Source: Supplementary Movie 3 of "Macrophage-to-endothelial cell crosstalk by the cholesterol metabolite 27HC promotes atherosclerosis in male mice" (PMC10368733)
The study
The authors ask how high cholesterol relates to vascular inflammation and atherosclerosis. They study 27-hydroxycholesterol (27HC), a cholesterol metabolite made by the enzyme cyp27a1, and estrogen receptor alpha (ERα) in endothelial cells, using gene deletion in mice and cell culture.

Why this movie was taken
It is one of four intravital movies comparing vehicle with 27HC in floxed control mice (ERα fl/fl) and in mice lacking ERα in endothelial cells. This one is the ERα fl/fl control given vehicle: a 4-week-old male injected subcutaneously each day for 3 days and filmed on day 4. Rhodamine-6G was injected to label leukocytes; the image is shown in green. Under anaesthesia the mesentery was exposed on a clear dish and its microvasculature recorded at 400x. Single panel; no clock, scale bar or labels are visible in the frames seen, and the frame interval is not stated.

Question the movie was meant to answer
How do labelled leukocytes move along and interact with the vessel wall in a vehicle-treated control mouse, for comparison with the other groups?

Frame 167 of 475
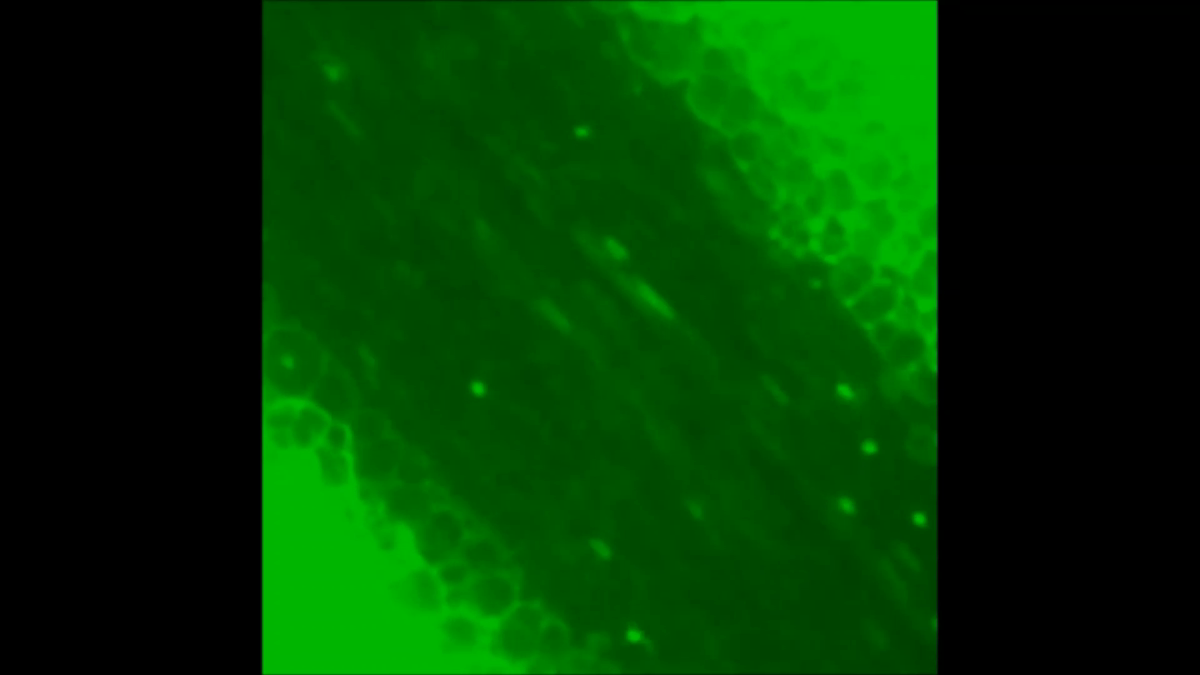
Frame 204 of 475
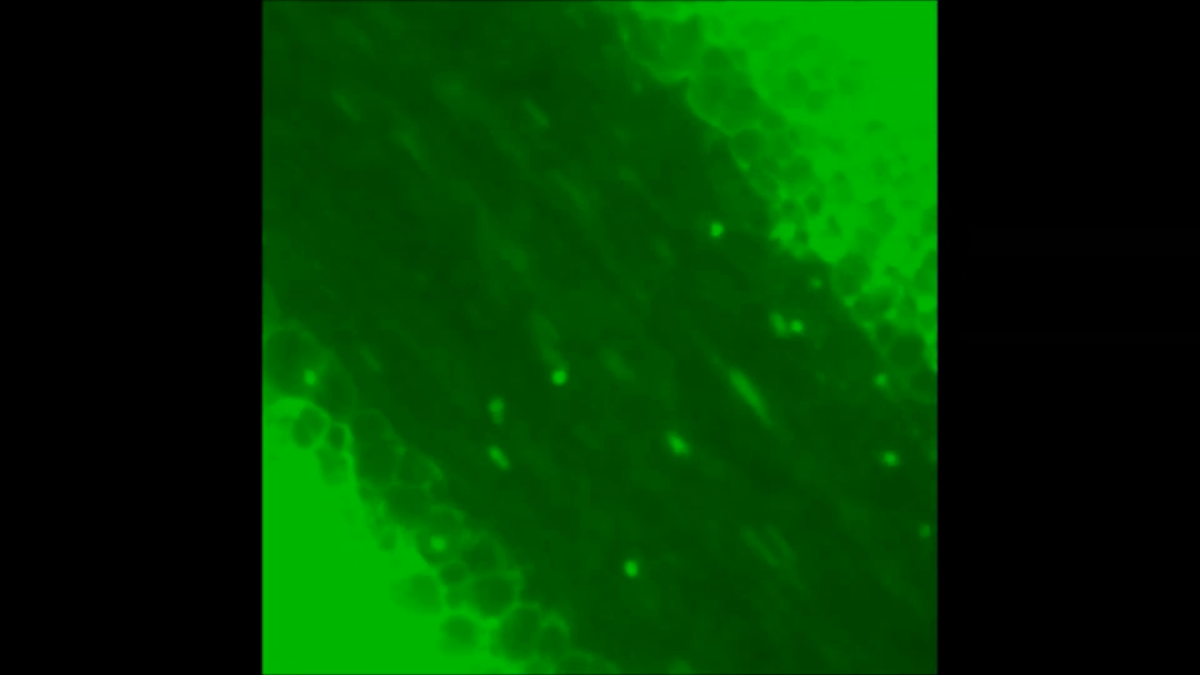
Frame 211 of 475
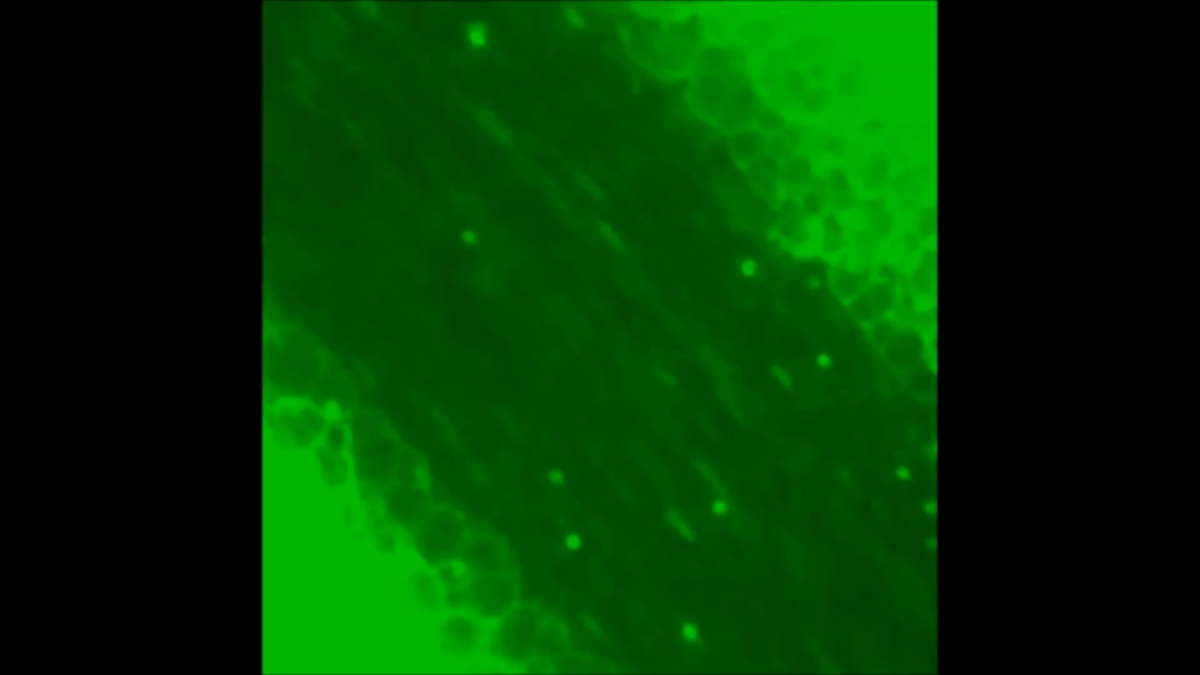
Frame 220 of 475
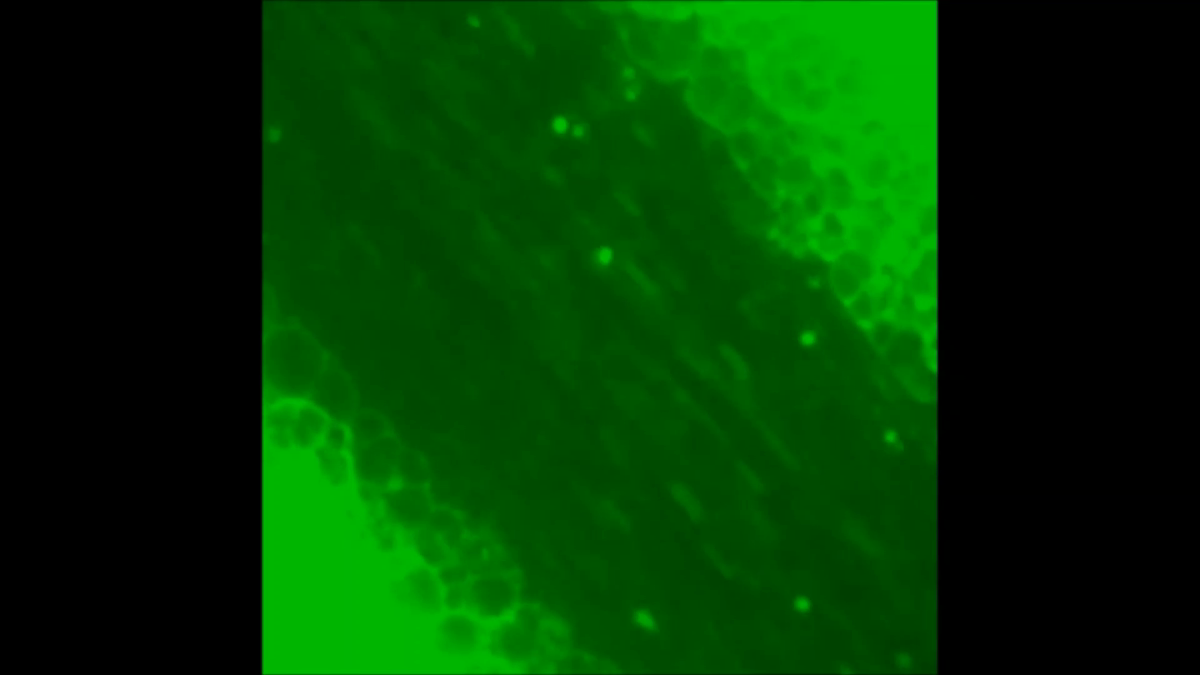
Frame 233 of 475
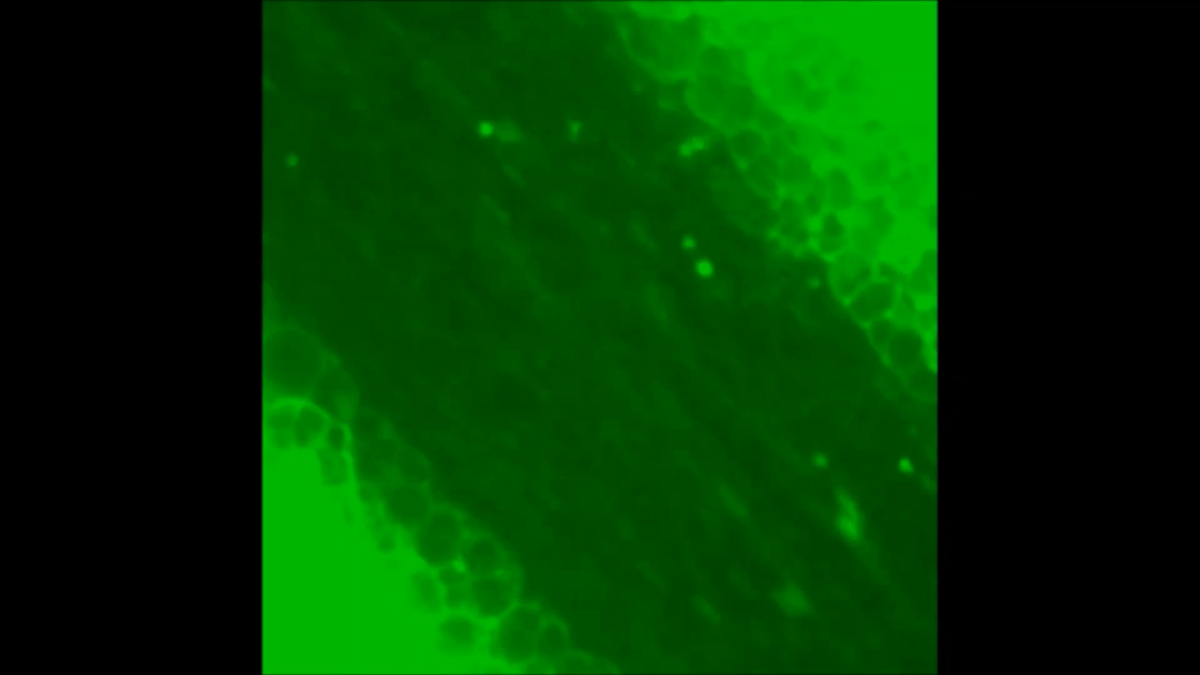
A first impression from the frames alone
Leukocyte pairs form repeatedly at the same wall positions. Seen: a close pair sits at nearly the same downstream place at 144-154, again at 204, and again at 247-257. Farther upstream, close pairs occupy nearly the same place at 185 and at 233. These are separate pairs, long apart. This joins two puzzles the summary kept apart, recurrent slowing sites and pairing. Inference: a locally adhesive or low-shear patch slows one cell so a follower catches up, so the wall would create pairs without leukocyte-leukocyte bonds. Mutual L-selectin/PSGL-1 tethering alone would not predict fixed pairing positions.

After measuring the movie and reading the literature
White blood cells bunch at fixed slow spots
Many white blood cells rolling along this mouse vessel slow down at the same fixed spots in the same narrow lane, and close pairs are seen there about as often as expected if cells simply bunch up at a slow spot, like cars on a slow stretch of road.

Leukocytes rolling along a venule meet the endothelium unevenly. The first reader saw close pairs recurring at two places and proposed that sticky or low-shear patches make pairs. First, the negative: the formation test failed. First contacts are no more confined to slow places than independent tracks give (5.8 px/frame against 5.3, 95% 3.0-7.9), though 21 of 37 episodes start already paired in broken tracks, so the test is weak.

Of five named appearances, four are real close pairs and three closed up where described. At the fat bulge a lone slow cell is joined at frames 177-180 and again at 226-228. Downstream, two cells close from 39 to 21 px at 139-141 and nearly stop. The frame-204 pair is a two-frame overtaking. The 247 pair had already travelled as a doublet; its follower then passed the stalled leader and a third cell took its place.

More robust is the slowing itself. In the upper lane, 4 of 7, 5 of 6, 4 of 8 and 4 of 6 passages linger at four sites, with almost none between (kymographs). Different tracks at the same place, at least 20 frames apart, have correlated speeds (r=0.46; 0.54 within a 10 px lane), gone 30 px along the flow or 20-40 px sideways; separated cells do not speed up together (r=0.06). Three of five other movies agree by number, one of them (Movie 6) by eye, with broader lanes; Movies 4 and 5 do not.

Slow spots concentrate pairs: 61% of pair-frames fall in the busiest tenth of places, but independent rollers give 62%. In the one doublet followed, separation swung from 8 to 58 px while lag varied less, but lag was not constant and separation tracked speed only moderately (r=0.43). Inference: slow places shorten the distance between cells already following each other, as in traffic, and sometimes let a follower catch a stalled cell. Bonds are not needed to explain location, but are not excluded: pair episodes exceed the null (37 against 24.5), which grouped arrival, hydrodynamics or tracking breaks could also cause.

Whether the patches are selectin density, endothelial relief or flow is untested. In what I read, the source paper reports only velocity; Fig. 1s,t and Supplementary Fig. 3e were not viewed. The nearest paper opened shows endothelial hotspots for neutrophil exit (PMC8437435). What remains new is fixed braking for rolling cells with pairing as a by-product: a modest new case of a known kind.

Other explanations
1. Leukocyte-leukocyte tethering (L-selectin/PSGL-1) sets pair positions: about 15%. Against: one follower overtakes and leaves; separation opens beyond 50 px; locations match independent rollers. For: pair episodes exceed the null (37 against 24.5). Not excluded; grouped arrival, hydrodynamic wake or track fragmentation also raise the count.
2. Local low shear beside the fat: about 25% as cause of the slow spots. Against: lanes 20-40 px apart uncorrelated in Movie 3. For: flow was not measured, and Movie 6 lanes are weakly correlated (0.21).
3. Pulsation or uneven frame timing: about 3% (synchrony r=0.06).
4. Drift, static debris or repeated frames: about 2%.
5. Chance passing: true for frame 204.

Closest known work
Nearest opened: PMC8437435 (keyword passages). Same: fixed endothelial places (junctional protrusions) treat successive cells alike; once one neutrophil used a site, others followed. Differs: crawling and exit across inflamed endothelium, not rolling. Left as new: fixed braking places for rolling cells, in narrow lanes, and pairs concentrating there as independent rollers would.
Not opened, abstract openings only: PMC5437312 (L-selectin binds PSGL-1 on other leukocytes), PMC5438556 (endothelial rather than haemodynamic restriction of recruitment), PMC7548125 (endothelial receptor clustering needed for rolling).
From memory, unchecked: uneven rolling velocity and endothelial heterogeneity along venules are long recognised outside the open set. Six searches found no report of pairs at fixed slow spots.

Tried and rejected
Frame 204 as a third pair: overtaking. Pair 247 as formed there: arrived paired, then swapped follower. First contacts enriched at slow sites: no, at midpoint (6.8 against null 5.0, 95% 3.2-7.3) or leader position. First attempts at other movies failed through repeated frames or gave no output; rerun on unique frames. Movies 1, 2 and 4 hold only 167-171 distinct frames: weak tests. No scale or clock, so speeds stay in px/frame. Not run: comparing dwell of pairs with dwell of single cells at the same site; blockade and shear tests cannot be run on a movie.

